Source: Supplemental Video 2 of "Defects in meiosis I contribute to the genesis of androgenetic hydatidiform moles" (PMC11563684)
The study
The authors look for gene variants in patients with recurrent molar pregnancies and use mice lacking Hfm1, a meiotic helicase gene, to study how oocytes go through meiosis.

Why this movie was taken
It is the wild-type (Hfm1+/+) control for live imaging of Hfm1-null oocytes. The genotype comes from the paper's text; no label in the frames gives it. Oocytes were collected from gonadotropin-injected females about 3 weeks old, matured in vitro for 18.5 h, stripped of cumulus cells and stained for 30 min. Red is DNA (Blue Nuclear Stain, shown in red); green is α-tubulin (SiR-tubulin), which marks the spindle; grey is phase contrast. Spinning disk confocal, single view, one image every 10 min, starting after about 19 h of maturation. The printed clock appears to be hours:minutes and runs from 20 min to 03:00. Scale bar 10 µm.

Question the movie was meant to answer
Where are the chromosomes and spindle material in a control oocyte, and how do they change over this period?

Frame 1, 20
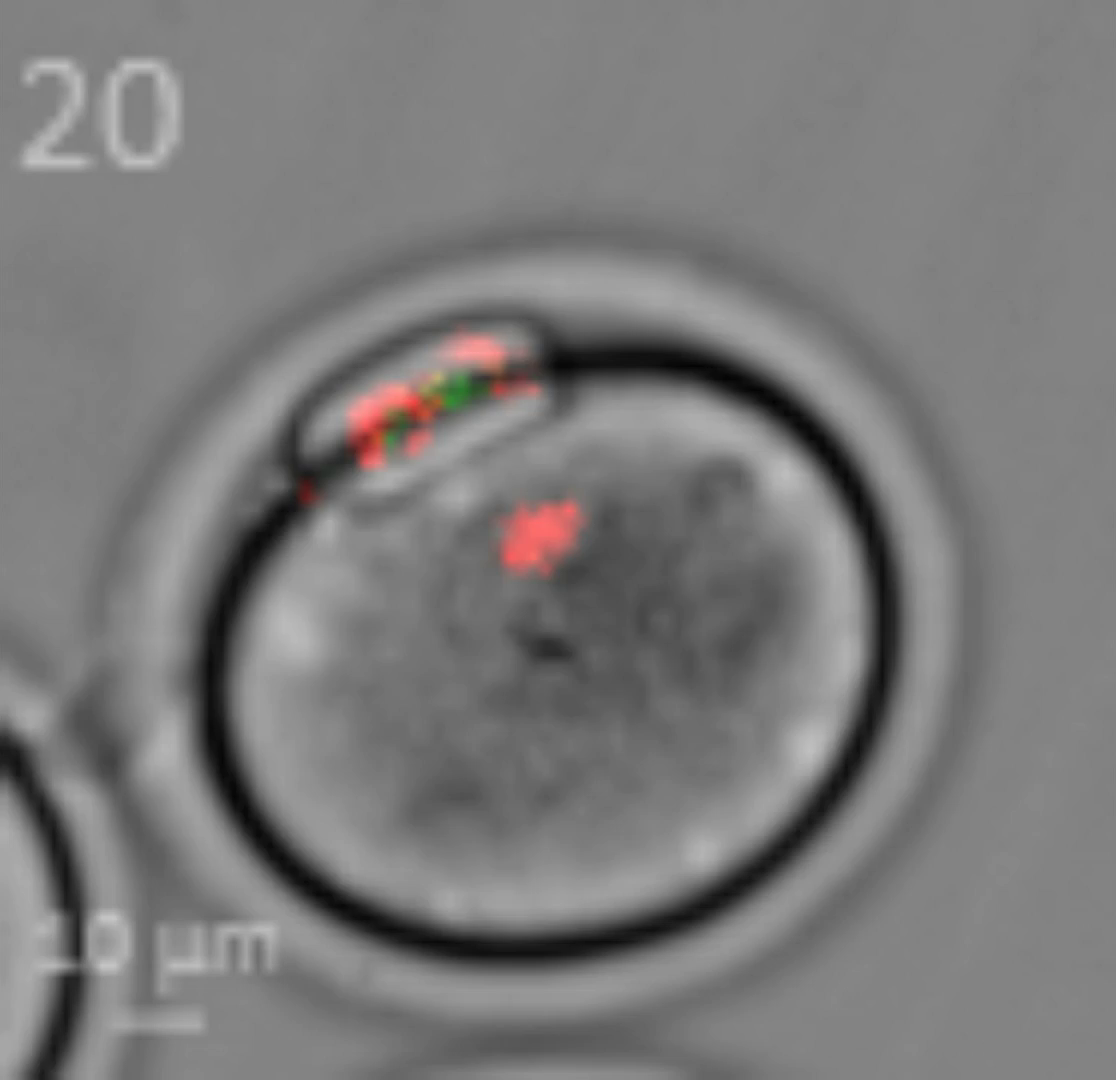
This mouse oocyte has already completed the first meiotic division: a flattened first polar body sits between the cell and its zona pellucida, the clear glycoprotein coat. In meiosis I, homologous chromosomes separate on a spindle that has moved to the cortex, so the cut is very unequal. One set goes into the small polar body and the egg keeps the other, along with nearly all the cytoplasm. In other work, the egg then builds a second spindle near the cortex and holds at metaphase II, with cytostatic factor restraining the anaphase-promoting complex until a sperm triggers calcium signals.

The egg's retained chromosomes form one compact cluster, roughly 10 µm inward from the polar body, and no nuclear envelope is evident around them. That fits a metaphase II-like state, but the frame does not prove it, because no tubulin signal surrounds the cluster. A spindle could be there but too dim, or outside this plane. Tubulin is detected only in the polar body, between and beside scattered DNA clumps, and is probably leftover division microtubules.

HFM1 supports crossover formation, and crossovers hold homologues together until anaphase I. This control therefore tests whether a normal egg keeps its chromosomes together and in place over the coming hours.

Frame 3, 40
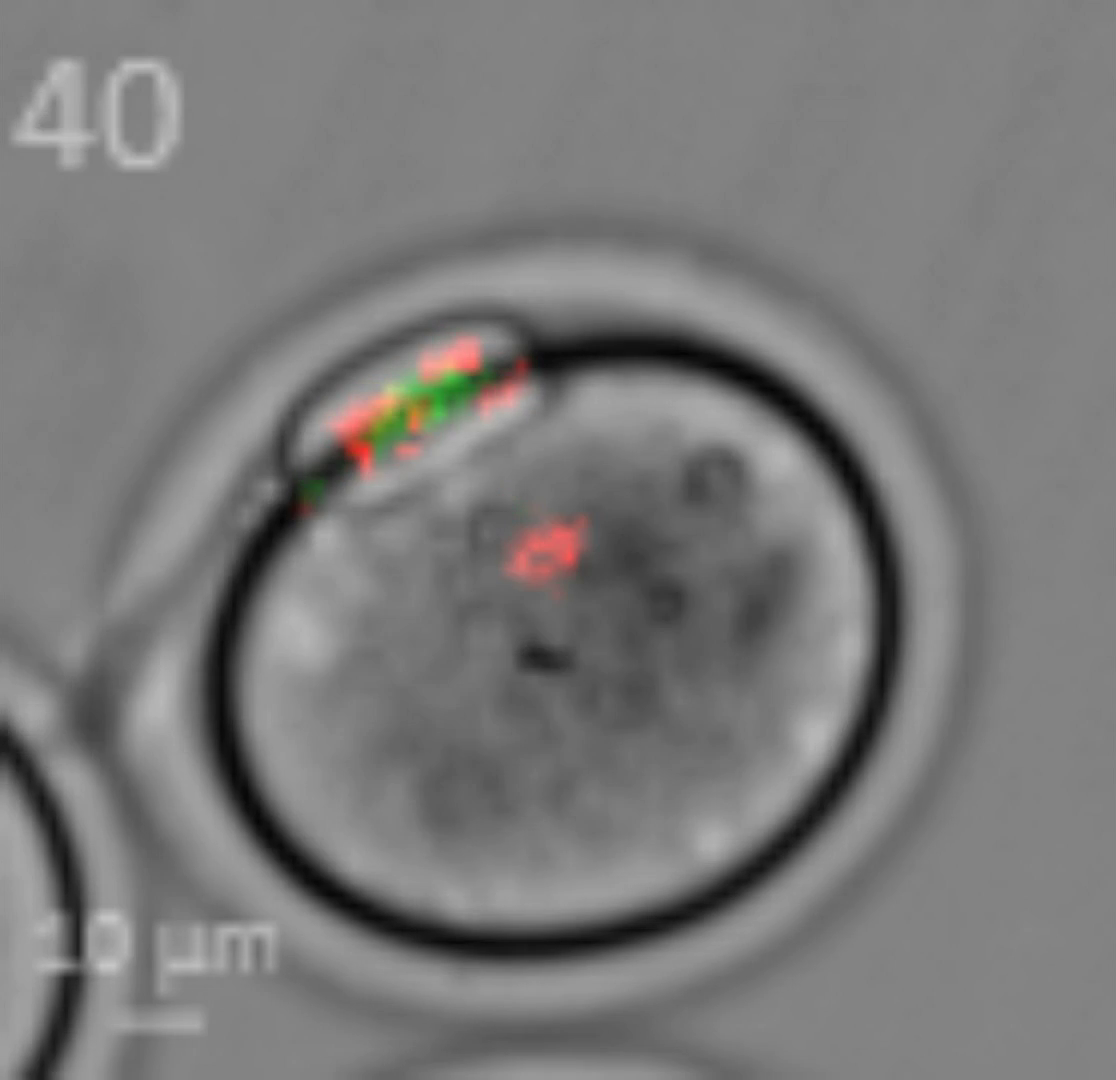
The egg holds its chromosomes together through these 20 minutes, while the polar body shows a growing tubulin signal. The egg's cluster stays in place within a micron or two, and no chromosome set moves away, as expected of an egg that has not entered anaphase II. The cluster becomes fainter, with a small gap at its centre at 40 min. The chromosomes may be tilting into a ring-like view, but a slight focus change could do the same, since vesicles nearby also sharpen. Tubulin is still undetected around them, so a metaphase II spindle remains unconfirmed.

In the polar body, separate tubulin patches extend step by step into a nearly continuous band with DNA clumps along its sides and ends. My earlier "leftover microtubules" reading is now less secure: its microtubules may be polymerising anew, perhaps around its own chromosomes. Alternatively, SiR-tubulin, which brightens on binding microtubules, may still be loading, probably faster in this small outer cell than in the egg.

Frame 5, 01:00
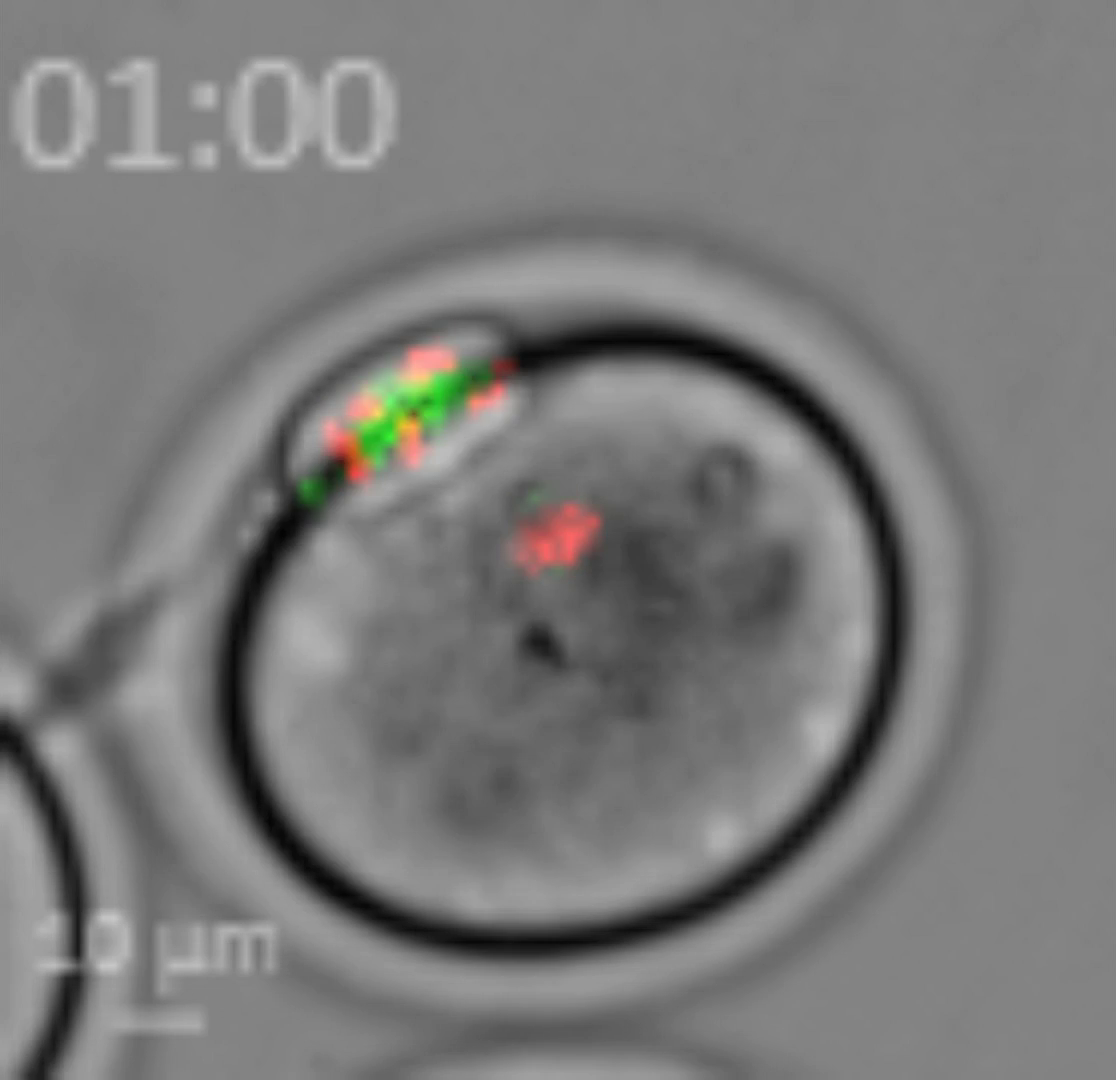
The egg still holds its chromosomes in one cluster near the polar body, and now gives the first hint of its own microtubules. A faint tubulin speck appears at 50 min, 7–8 µm from the cluster's centre on the side facing the polar body. At 01:00 a speck lies on that side about 5 µm out, and a second, almost as faint, touches the opposite edge. The line joining them crosses the long axis of the cluster almost at a right angle, as a spindle axis crosses a metaphase plate. Mouse eggs lack centrioles and gather spindle poles from microtubule-organising centres, so these could be pole material. With no fibres reaching the chromosomes, they do not yet establish a metaphase II spindle. The gap in the cluster closes by 01:00 without any chromosomes separating, so it was probably a change of tilt or focus.

Polar body tubulin brightens into a thicker band, while its DNA clumps stay along the sides and ends. A separate spot at the polar body's edge brightens too. It could be a midbody remnant, but DNA stain marked this place at 20 min before tubulin did, so a small DNA-containing fragment fits as well. Signal rising in all these places makes continued SiR-tubulin loading more likely, although new polymerisation in the polar body remains possible.

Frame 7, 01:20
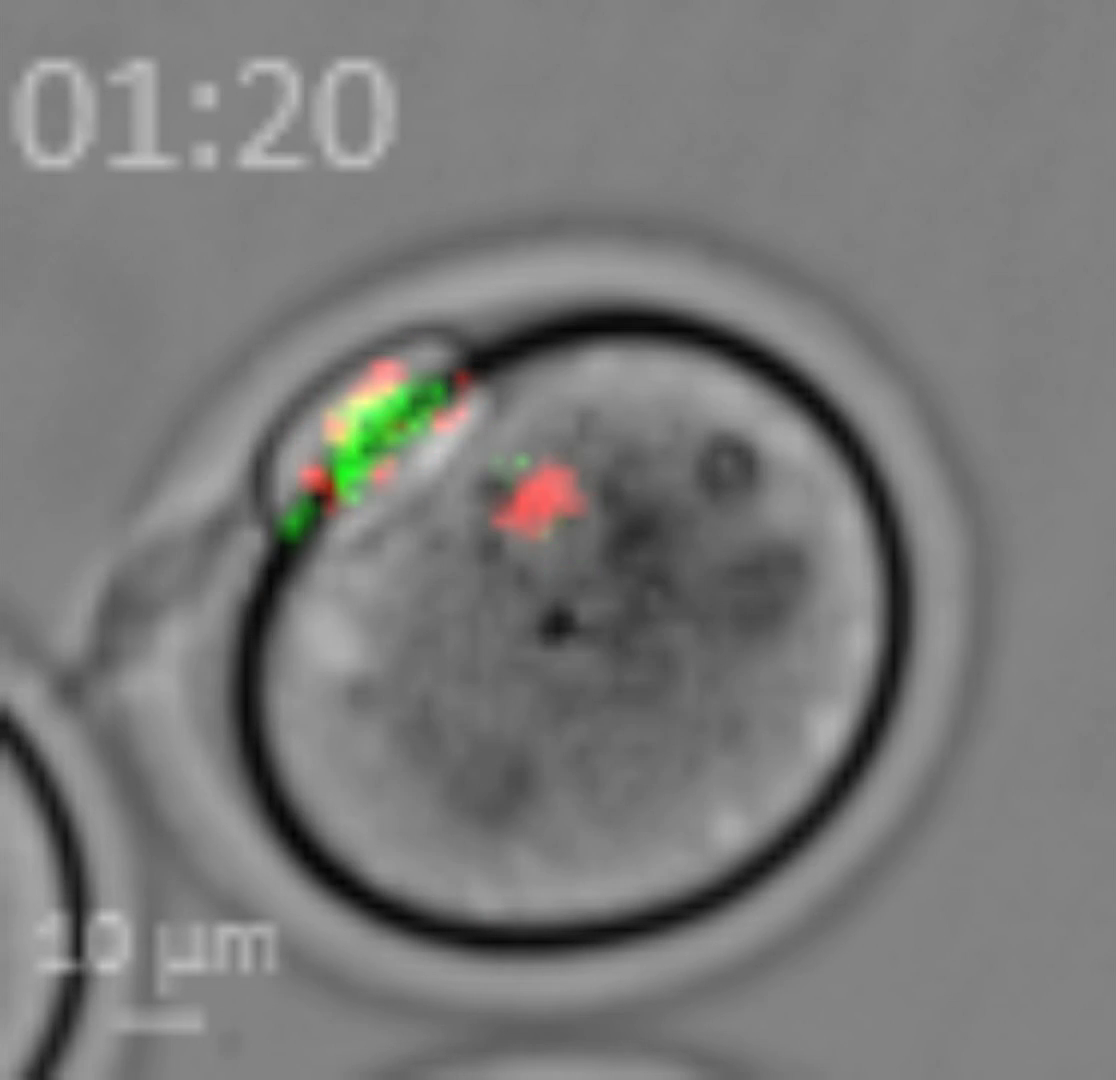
The egg keeps its chromosomes in one compact cluster, and the two-sided tubulin layout first hinted at by 01:00 persists and brightens, mainly on the near side. At 01:10 a dim speck lies on the side facing the polar body and another on the opposite side. By 01:20 two brighter specks mark the near side, with only a trace at the far edge. The cluster is elongated across the line joining them, as a metaphase plate would be between two poles. The specks are probably pole material or short stretches of spindle, but they are close to the detection limit and no fibres connect them.

The cluster moves about 5 µm in 20 min, which brings it 3–4 µm closer to the nearest visible cortex, now about 18 µm away. The polar body slides about 5 µm along the egg surface, so the gap between the two shrinks by only about 2 µm. A large vesicle in the opposite half of the egg moves only about 1 µm, so whole-egg rolling fits poorly. Local cytoplasmic drift or active movement toward the cortex fits better. No chromosomes separate.

Polar body tubulin becomes denser, and the spot at its edge brightens and lengthens, which still fits continued SiR-tubulin loading.

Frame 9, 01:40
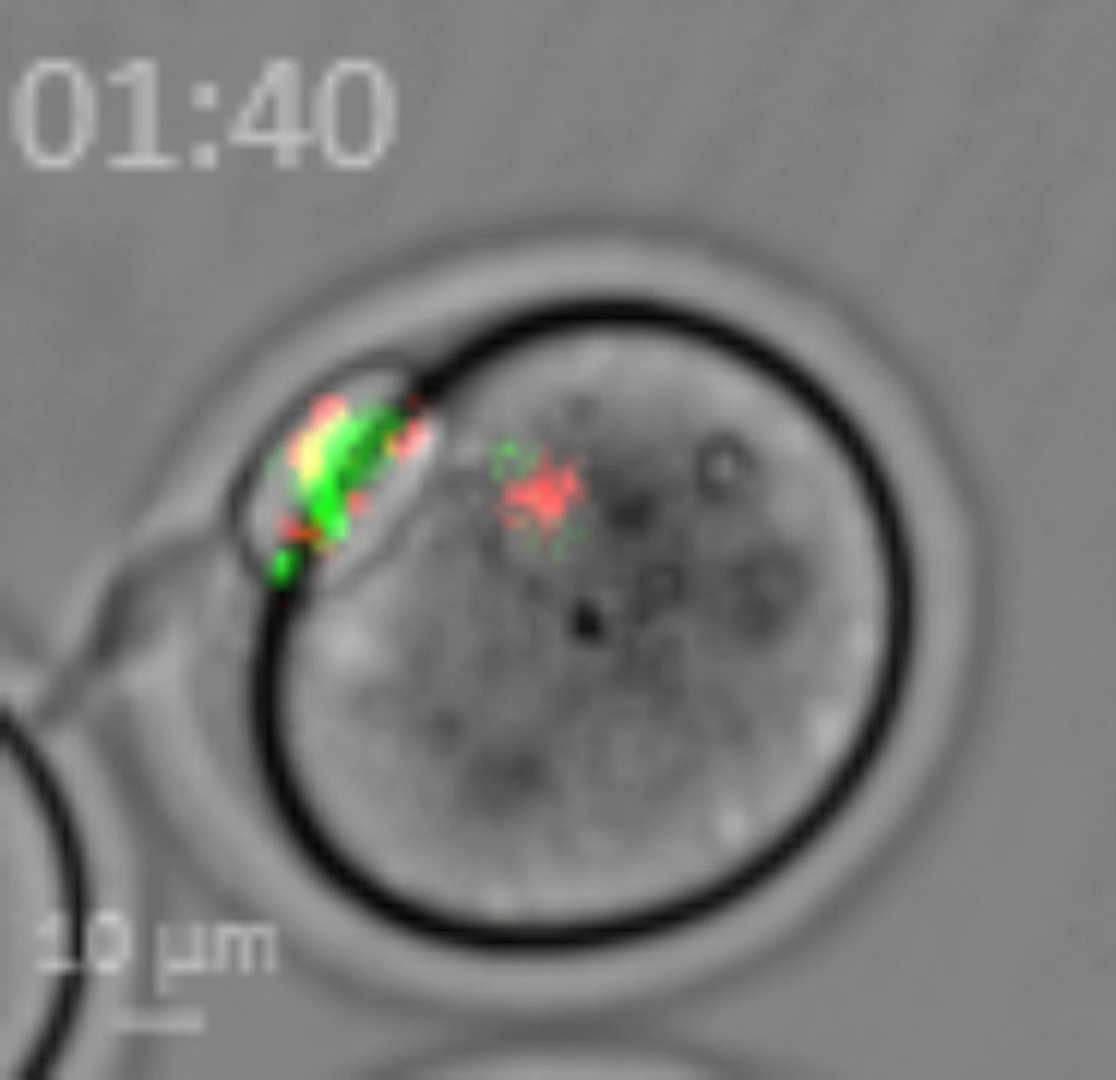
The egg now shows tubulin more clearly on opposite sides of its chromosomes, which strengthens the case for a bipolar spindle. At 01:30 only small specks touch the cluster's edges, but by 01:40 a group of specks lies on each side, their centres about 10 µm apart and their outer edges about 14 µm apart. This outer span is the better guide to spindle length. It is a minimum, because poles too dim to detect or tilted out of the plane would add to it. No continuous fibres span the gap.

The chromosomes stay in one mass, though its outline becomes ragged, with short projections. These may be chromosome ends at the edge of the plate, or a change in focus. No second set moves away, so there is still no sign of anaphase II.

The polar body slides about 6 µm along the egg surface while the cluster moves less than 1 µm, widening the gap between them. The polar body itself is moving, because a large vesicle also hardly moves, so whole-egg rolling fits poorly. The egg is slowly becoming rounder at the same time, which may change how tightly the polar body is held against the zona. The polar body keeps its dense tubulin and scattered DNA.

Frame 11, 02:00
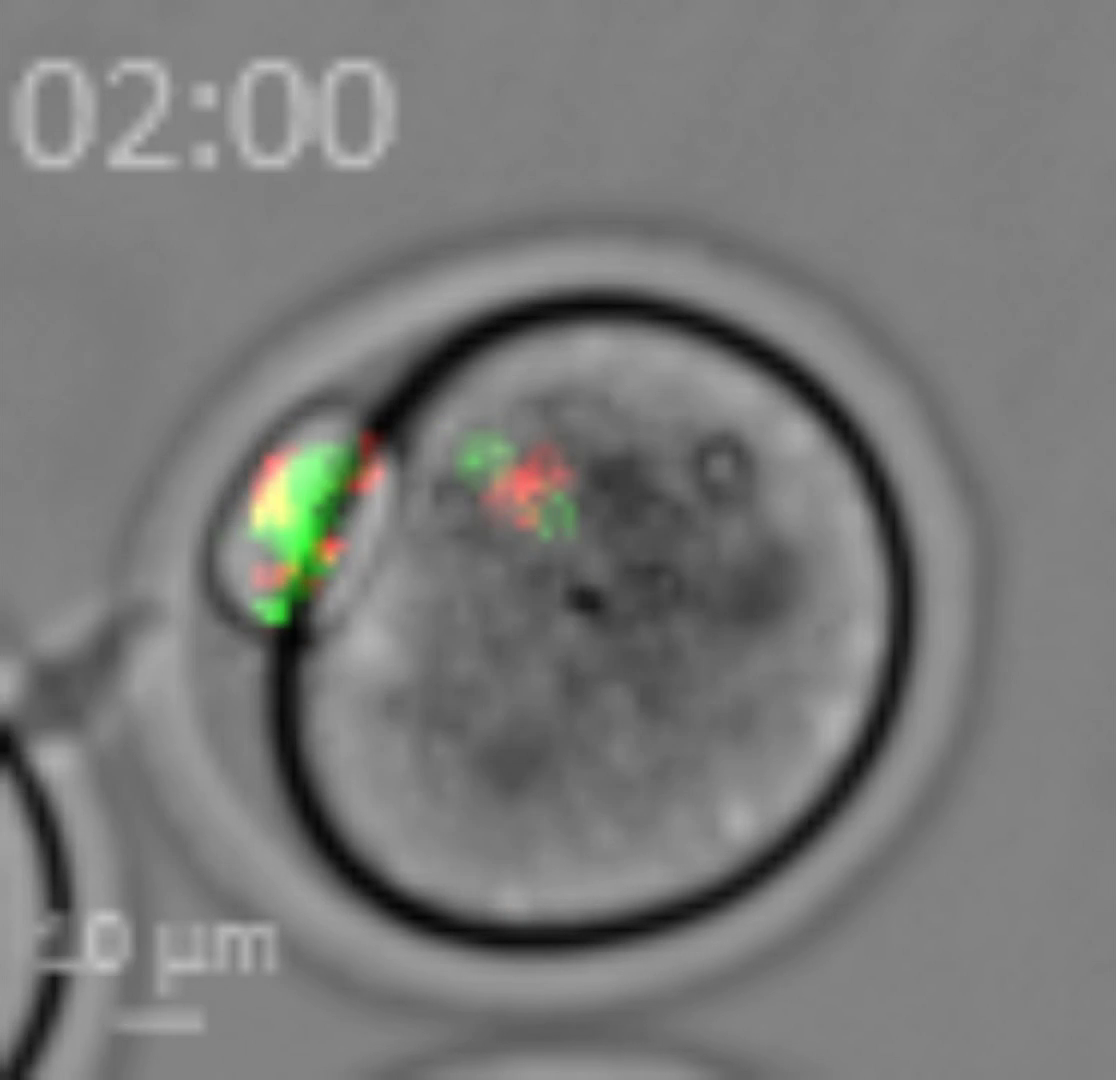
The egg now has the clearest two-sided spindle layout so far: a larger, brighter tubulin patch lies on each side of its chromosomes, still about 10 µm apart. The far patch overlaps the edge of the DNA at 01:50 and by 02:00 lies mostly beyond it but still against it. Microtubules are probably densest near the poles, so these regions would cross the detection limit first. Bridging fibres remain undetected, and continued SiR-tubulin loading could explain the gain as well as new assembly.

The line joining the patches turns by roughly 25°, so that its outer end follows the polar body, which slides the same way along the egg surface. It already pointed almost straight at the nearest visible cortex at 01:40, so the turn does not aim it any better. A large vesicle hardly moves, so simple rolling of the whole egg fits poorly. The spindle may be pivoting, or a different part of it may be in view.

The chromosomes look clumpier but stay between the patches, with no sign of anaphase II. In the polar body, tubulin forms a broader mass, still flanked by DNA.

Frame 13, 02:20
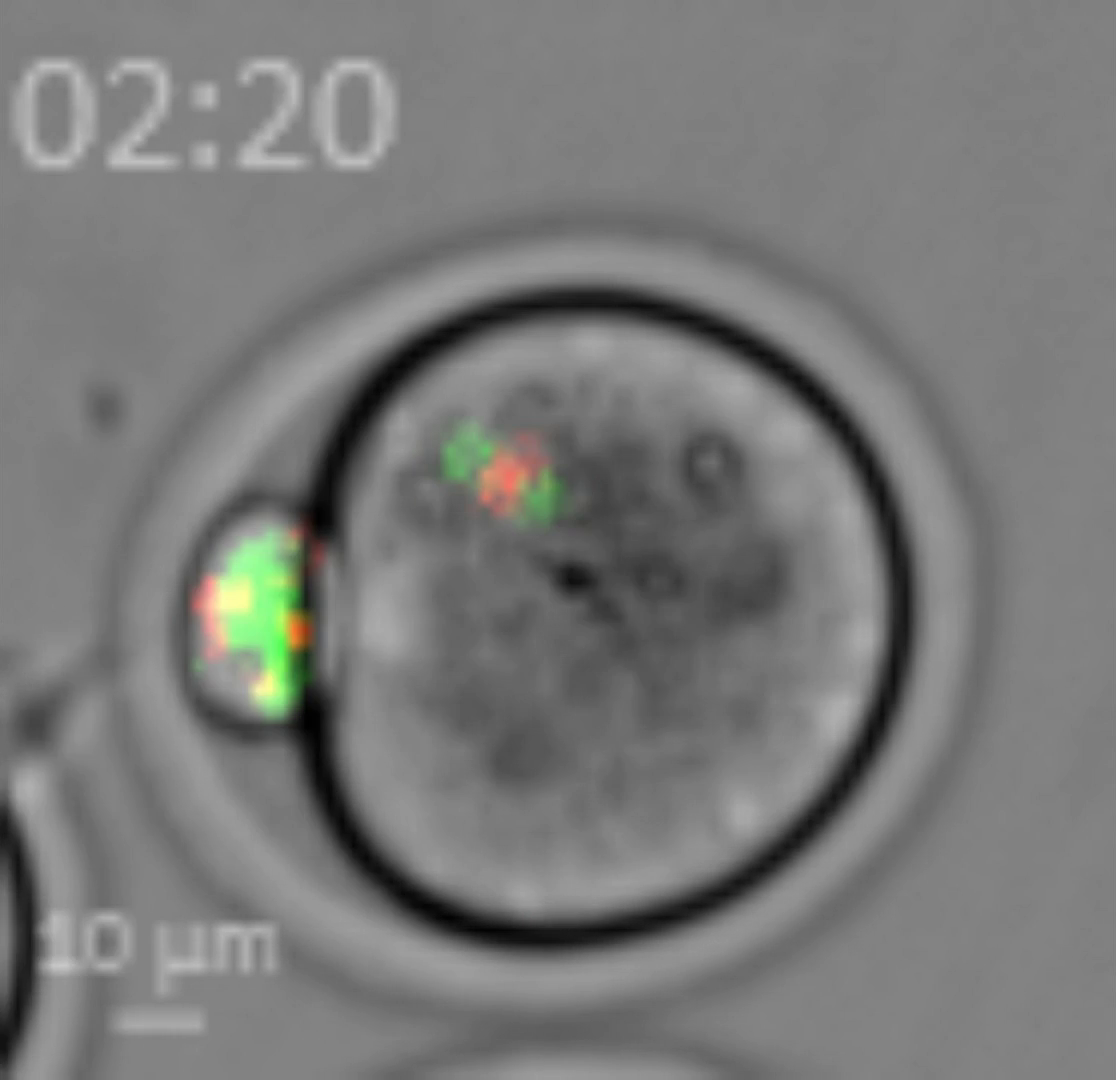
The egg holds its chromosomes between two tubulin patches, and the spindle reading becomes stronger. By 02:20 both patches touch the DNA, their centres still roughly 10 µm apart, and the chromosomes stretch across the line joining them, as a metaphase plate would. The patches are probably the two spindle halves, but fine fibres remain undetected. No chromosome set moves toward either patch, which fits an arrest at metaphase II.

The whole egg rounds up fastest in this interval: its ratio of length to width falls from about 1.12 to 1.07. The polar body slides roughly 12 µm along the egg surface, in two similar steps, and becomes shorter and thicker. Rounding of the egg probably gives it more room beneath the zona, although which change drives the other cannot be told. The chromosomes shift only 2–3 µm, much like a dark granule nearby, so they are probably drifting with the cytoplasm. The polar body is evidently loosely held and is becoming a poor landmark for the spindle. The line between the patches tilts by about 10°, mostly after 02:10, through a small pivot or a change of plane.

Polar body tubulin stays broad and dense, with DNA clumps overlapping it or along its edges, and shows no clear two-sided layout.

